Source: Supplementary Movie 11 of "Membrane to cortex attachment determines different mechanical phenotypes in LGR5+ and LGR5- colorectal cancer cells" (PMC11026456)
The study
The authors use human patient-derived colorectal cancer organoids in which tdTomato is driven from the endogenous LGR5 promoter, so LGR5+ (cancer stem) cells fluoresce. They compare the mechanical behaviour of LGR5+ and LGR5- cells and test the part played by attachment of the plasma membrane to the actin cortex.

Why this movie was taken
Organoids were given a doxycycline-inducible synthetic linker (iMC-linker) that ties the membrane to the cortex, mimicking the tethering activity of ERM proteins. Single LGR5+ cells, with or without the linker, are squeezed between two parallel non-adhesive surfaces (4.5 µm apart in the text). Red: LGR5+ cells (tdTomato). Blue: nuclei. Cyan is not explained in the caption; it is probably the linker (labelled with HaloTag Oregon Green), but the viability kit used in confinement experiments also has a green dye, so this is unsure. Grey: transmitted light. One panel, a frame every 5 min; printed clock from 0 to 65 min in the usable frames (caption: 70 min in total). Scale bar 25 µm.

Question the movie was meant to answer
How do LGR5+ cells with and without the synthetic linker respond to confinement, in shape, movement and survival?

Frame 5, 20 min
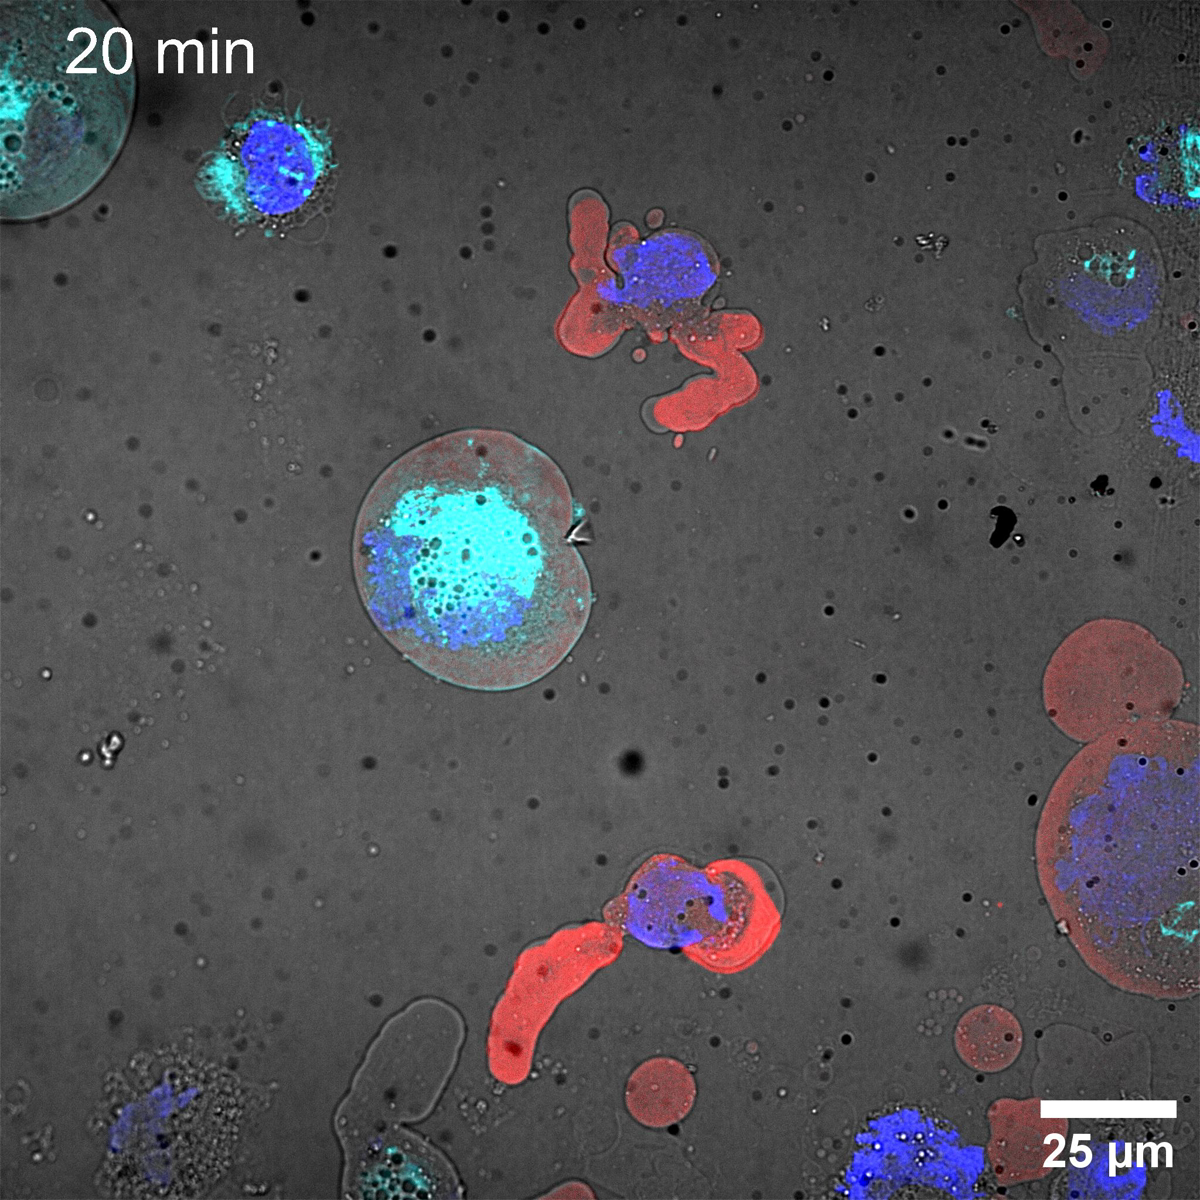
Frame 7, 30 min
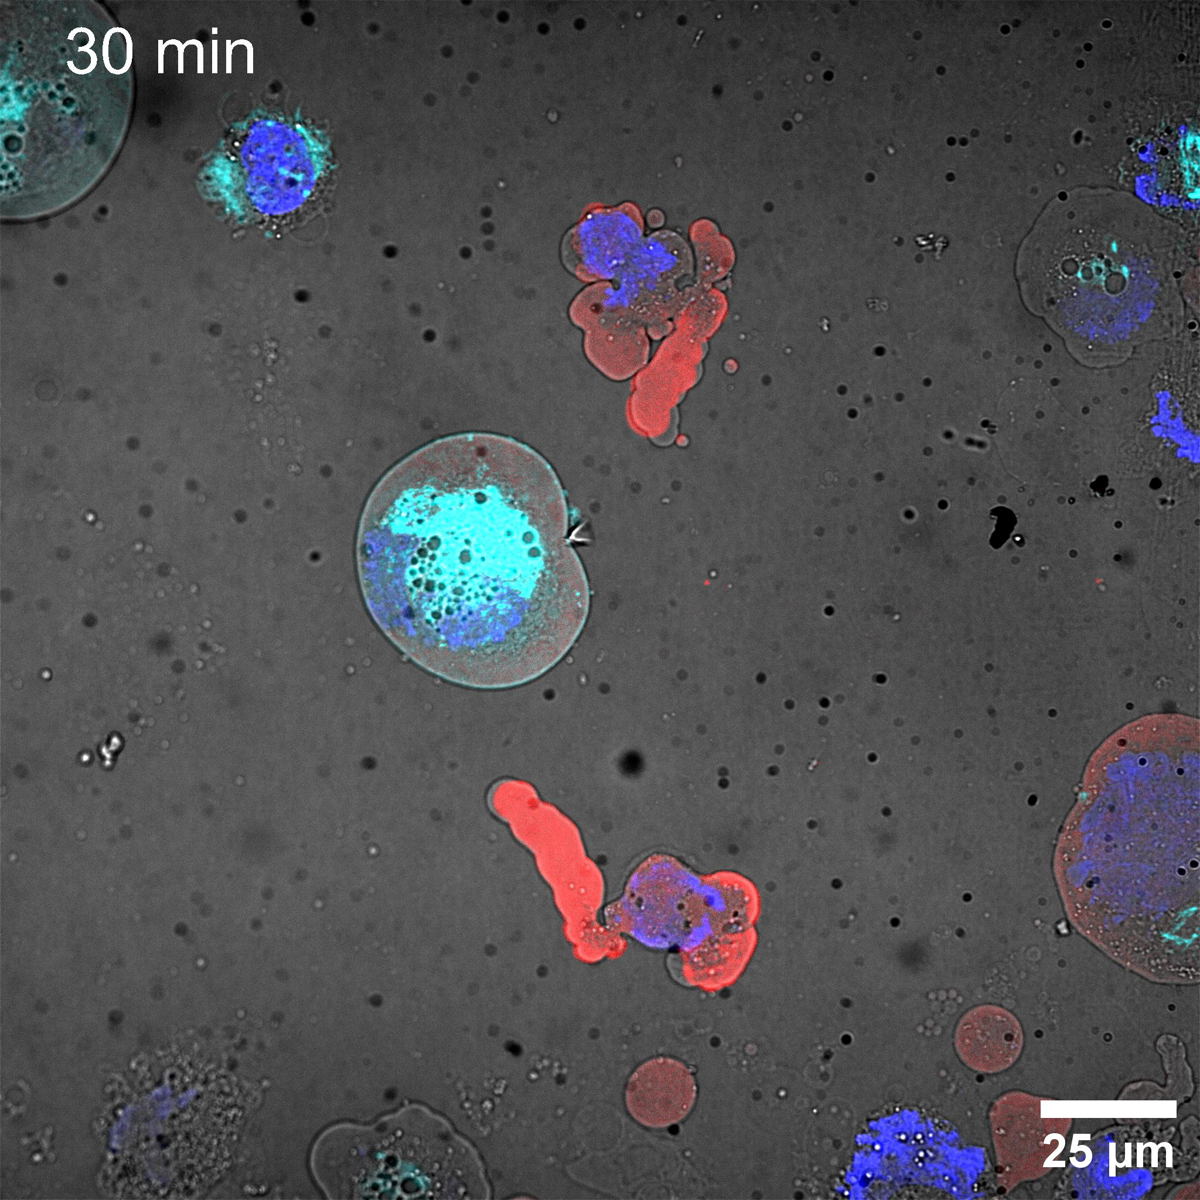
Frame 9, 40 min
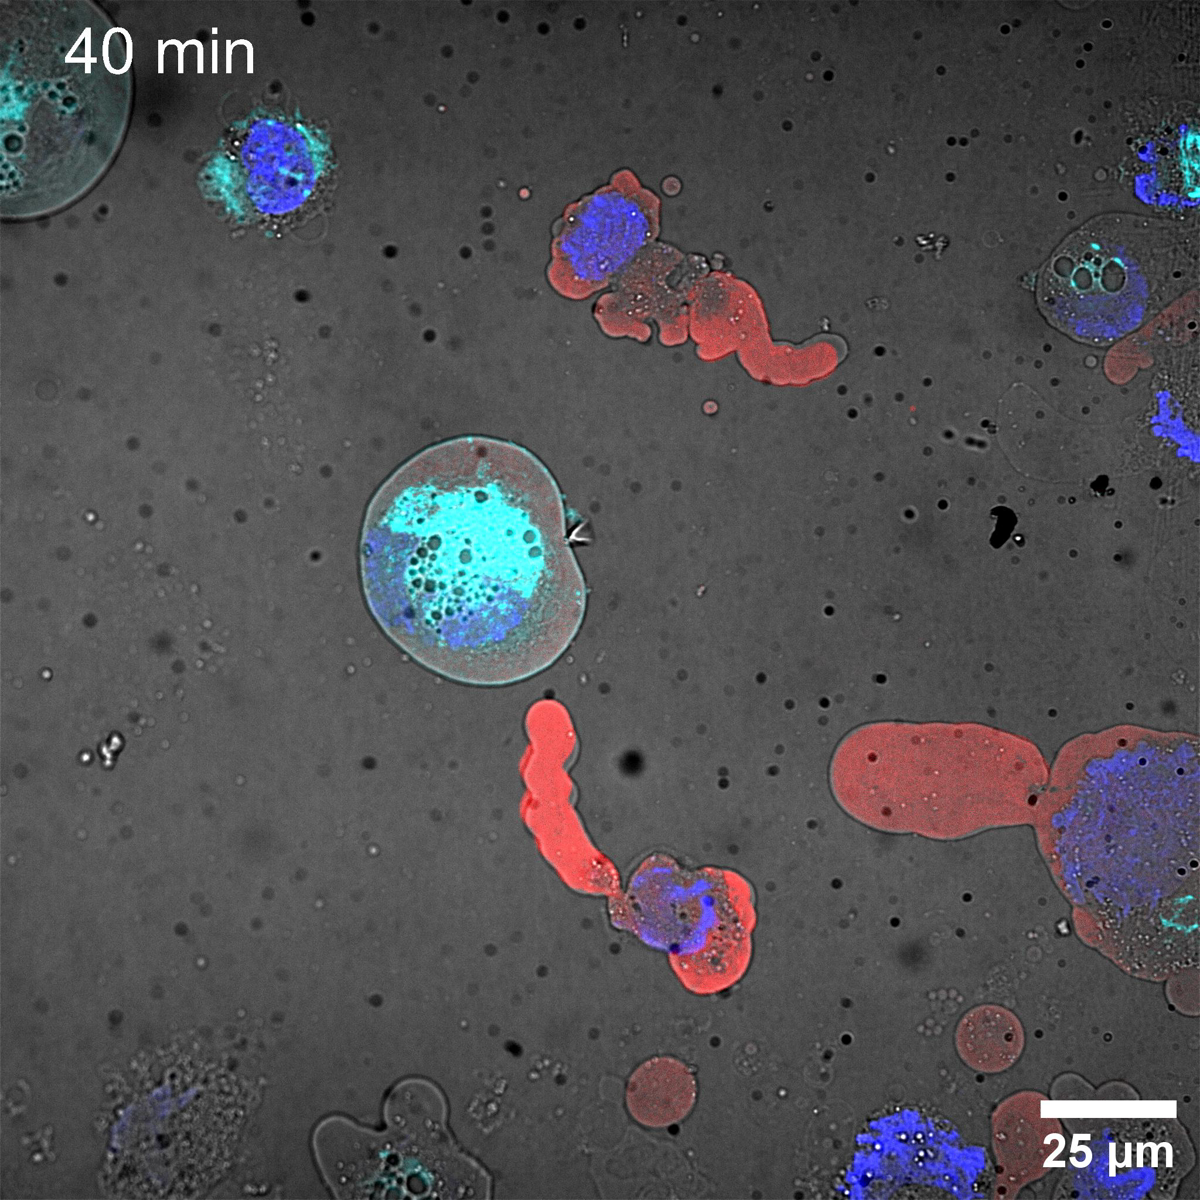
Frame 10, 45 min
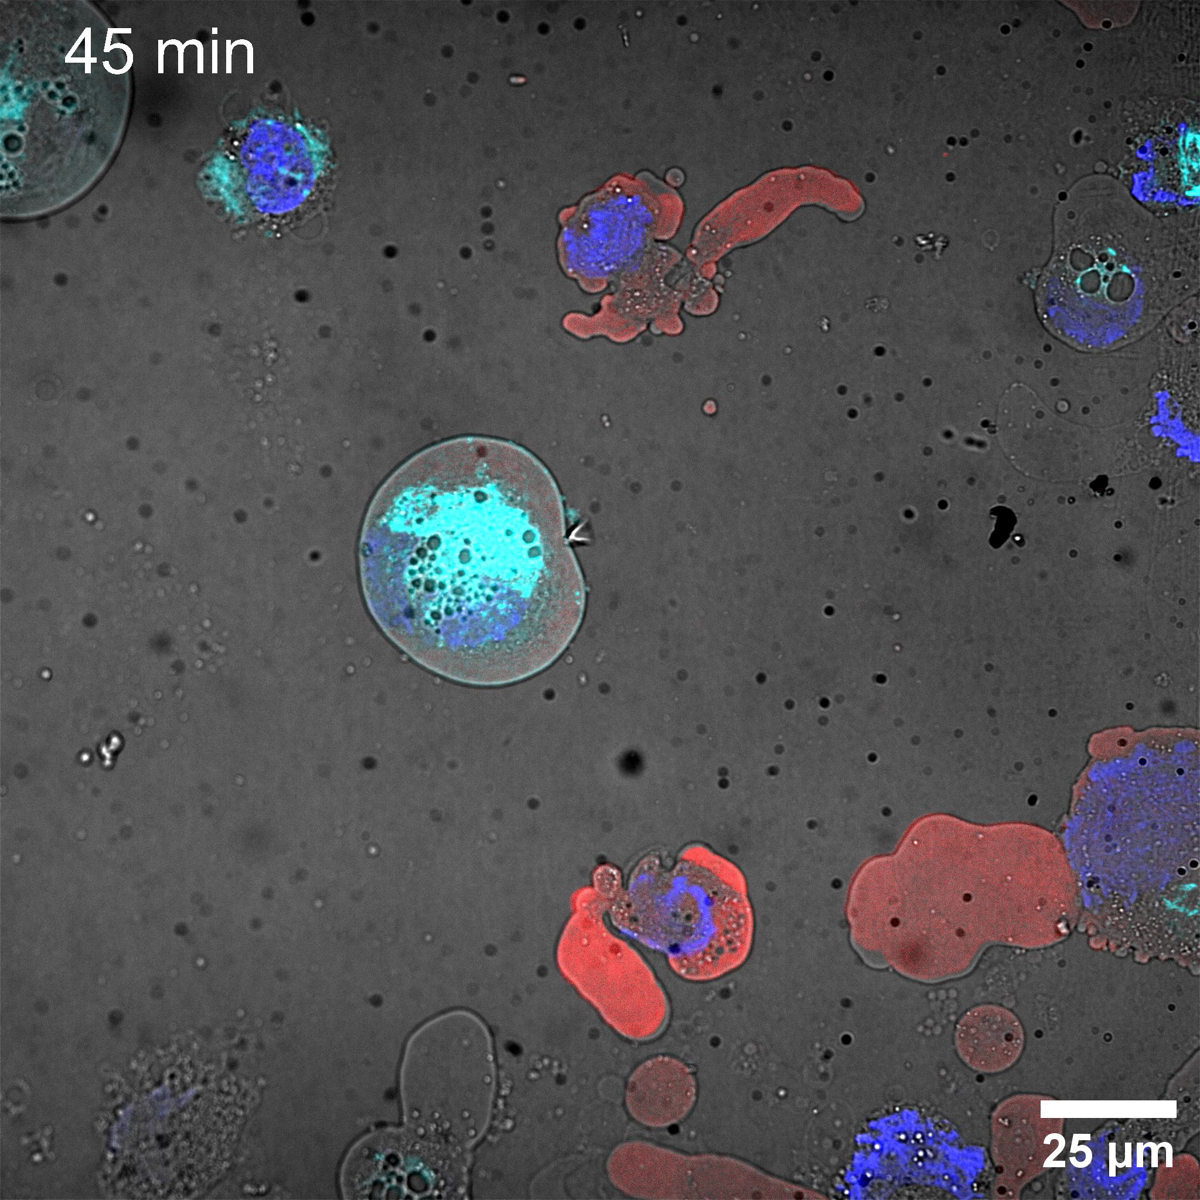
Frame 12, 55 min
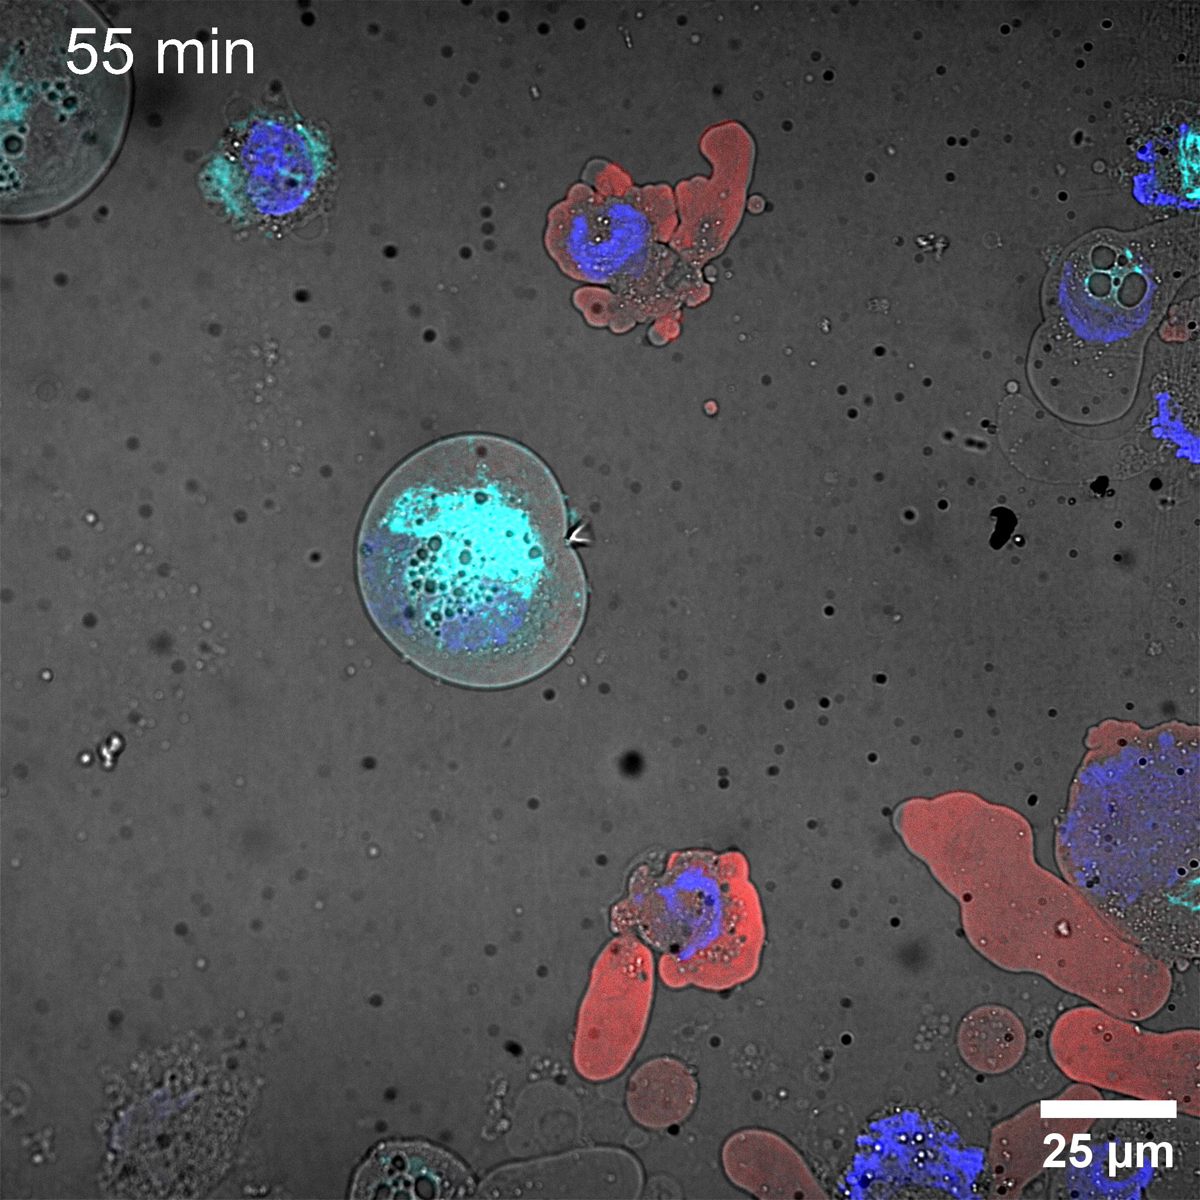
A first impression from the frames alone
Presumed linker moves from a central pool to the rim within about one frame, together with a transient cyan-lined cleft, and the margin then settles. Seen: up to 10 min the rim holds tdTomato but almost no cyan, and part of the margin advances. At 15 min cyan appears through the periphery as a cyan-lined cleft indents the upper margin. At 20-40 min cyan lines the edge and the cleft disappears, and later the line weakens. Inference: if cyan is the linker, tethering is not fixed by expression level but can be loaded onto the membrane during confinement, perhaps after a local cortical contraction or rupture mixes the central pool with the rim. The cell would then be a before/after test of tethering in itself. Alternatives are leakage of dye or cleaved HaloTag from internal stores, or cyan not being the linker. It is one cell and the order of cleft and release is unresolved at 5 min.

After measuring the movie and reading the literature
Membrane linker spreads to one squeezed cell's edge
In one squeezed cancer cell, an artificial protein built to tie the membrane to the cell's inner skeleton appears in the outer cytoplasm within five minutes and then brightens along the edge over the next 5-25 minutes, with no sign that the cell burst; other cells in the movie do not show this change.

This is one cell, and the tests that would give its cause (actin and membrane markers, FRAP, a non-binding linker, faster imaging) cannot be run on this movie.

A cell making a synthetic membrane-to-cortex linker should, in the simplest view, carry it on its membrane throughout. The central cell does not. For ten minutes most linker sits in a saturated pool, while the outer cytoplasm, full of tdTomato, has little. At 15 min cytoplasmic cyan jumps from about 5 to 24 display units and reaches about 30 by 25 min. Red falls slightly over the same step and other cells' cyan declines, so neither the grey layer nor display gain explains it.

The first reader was right about this entry and the cyan-lined cleft. The order needs refining: cytoplasm first, edge later. Corrected with tdTomato as a soluble marker, edge-to-cytoplasm cyan goes from 0.34 at 15 min to 1.07 at 25 and 1.34 at 40, with an uncertain correction. Part of the visible line is transmitted light, and later fading is mainly bleaching. Nor was the edge bare before: patches line it at 0 and 5 min.

The cell shows no leak. Its tdTomato decays about as fast as a still red fragment, which matters because the authors suggest that tethering favours membrane fracture.

Cyan is almost certainly linker: Fig. 5h labels it and shows a pool with a rim line, while the viability dye marks nuclei.

The likeliest reading is that a contraction mixes linker-bearing material outward and some then collects at the edge. Cortex re-forming at retracting membrane is known from colorectal blebs. But the support is thin. Early cyan patches lie where the margin had retracted (rho -0.40, p 0.004); without one sector this vanishes (rho -0.08, p 0.63), and it is absent from 25 min. Edge cyan does not predict stillness: the cleft refilled at once, and cyan tends to precede advance (rho +0.29, p 0.05). The margin was already slowing before the edge filled. Spread of endomembranes, or free dye from a failing cell, remains possible.

Counts also narrow it. Of about seven cyan-bearing cells, one shows the change. Three other moving cells hold cyan pools through repeated blebbing and none gains a cyan edge. One quiet disc has rim cyan from the start. Movies 2 and 3 lack the linker.

The source prints the pool-plus-rim pattern but, in the parts read, not its timing; supplementary figure pages were not viewed. What is left is a real but modest event in one cell, a new case of a known kind.

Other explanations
1. Membrane or organelle material carrying linker (ER, Golgi, vesicles) is pushed into the rim as the cell flattens and contracts, edge brightness partly passive, about 30%. For: mottled plume at 10 min, spots and stalk. Against: edge later continuous and, after correction, as bright as or brighter than the cytoplasm.

2. Cleaved or free HaloTag/dye released from stores as the cell becomes unwell, about 15%. For: vacuoles, immobility, and dying cells as a counted category in linker cells. Against: a purely soluble dye should follow tdTomato at the edge, and at 25-45 min it does not.

3. Focus, colour misregistration or grey-edge artefact: below 5% for the cytoplasmic rise, higher for the edge line. The transmitted edge itself brightens (red edge minus cytoplasm 5 to 36), so the visible line exaggerates loading; green minus red removes grey but not focus change or misregistration.

4. Plasma-membrane rupture with leak, below 5%: tdTomato is lost no faster than in a still red fragment.

5. Viability dye, below 5%: mostly wrong location, and labelled linker in Fig. 5h.

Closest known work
Nearest opened: PMC7817837 (passages), blebbing DLD1 colorectal cells; actin rebuilds under the membrane as blebs turn to retraction, and activated ezrin promotes retraction. Same: linker protein role at retracting membrane. Differs: native ezrin, ordinary blebs, no central store or whole-edge brightening. What is left as new is only the timed appearance of a synthetic linker at the edge in one confined cell.

PMC11026456 (source, opened): same linker and confinement; static pool-plus-rim image.

PMC7875115 (passages): membrane tension and ezrin in stem cells, citing a companion study with a purely mechanical actin-membrane linker; no relocalisation under confinement in the passages read.

Abstracts only: PMC4632591 (cortex re-formation in bleb retraction), PMC12699424 (low linker enrichment at the leading edge directs blebs), PMC9355349 (ezrin as a sliding anchor). The 9 searches returned no timed edge loading of a synthetic linker; the original linker paper was not found.

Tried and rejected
First automatic contour jumped to the central pool in frames 3-10; replaced in a check, and numbers from a check are not used. Rupture rejected with the red-fragment control. 'Cyan marks retraction' as a general rule: not upheld. 'Loaded edge predicts stillness': not upheld within the cell (early rho +0.29 with the next advance, p 0.05; late -0.02, p 0.84). Central-pool depletion could not be measured: the pool is saturated and its summed cyan does not drop at 15 min. Other cells: the top-left disc has rim cyan at 0 min, so any transition was missed; the lower-right cell has only a small spot at or near its margin at 25-35 min; upper-right and bottom-left cells bleb with a central pool and no cyan edge.

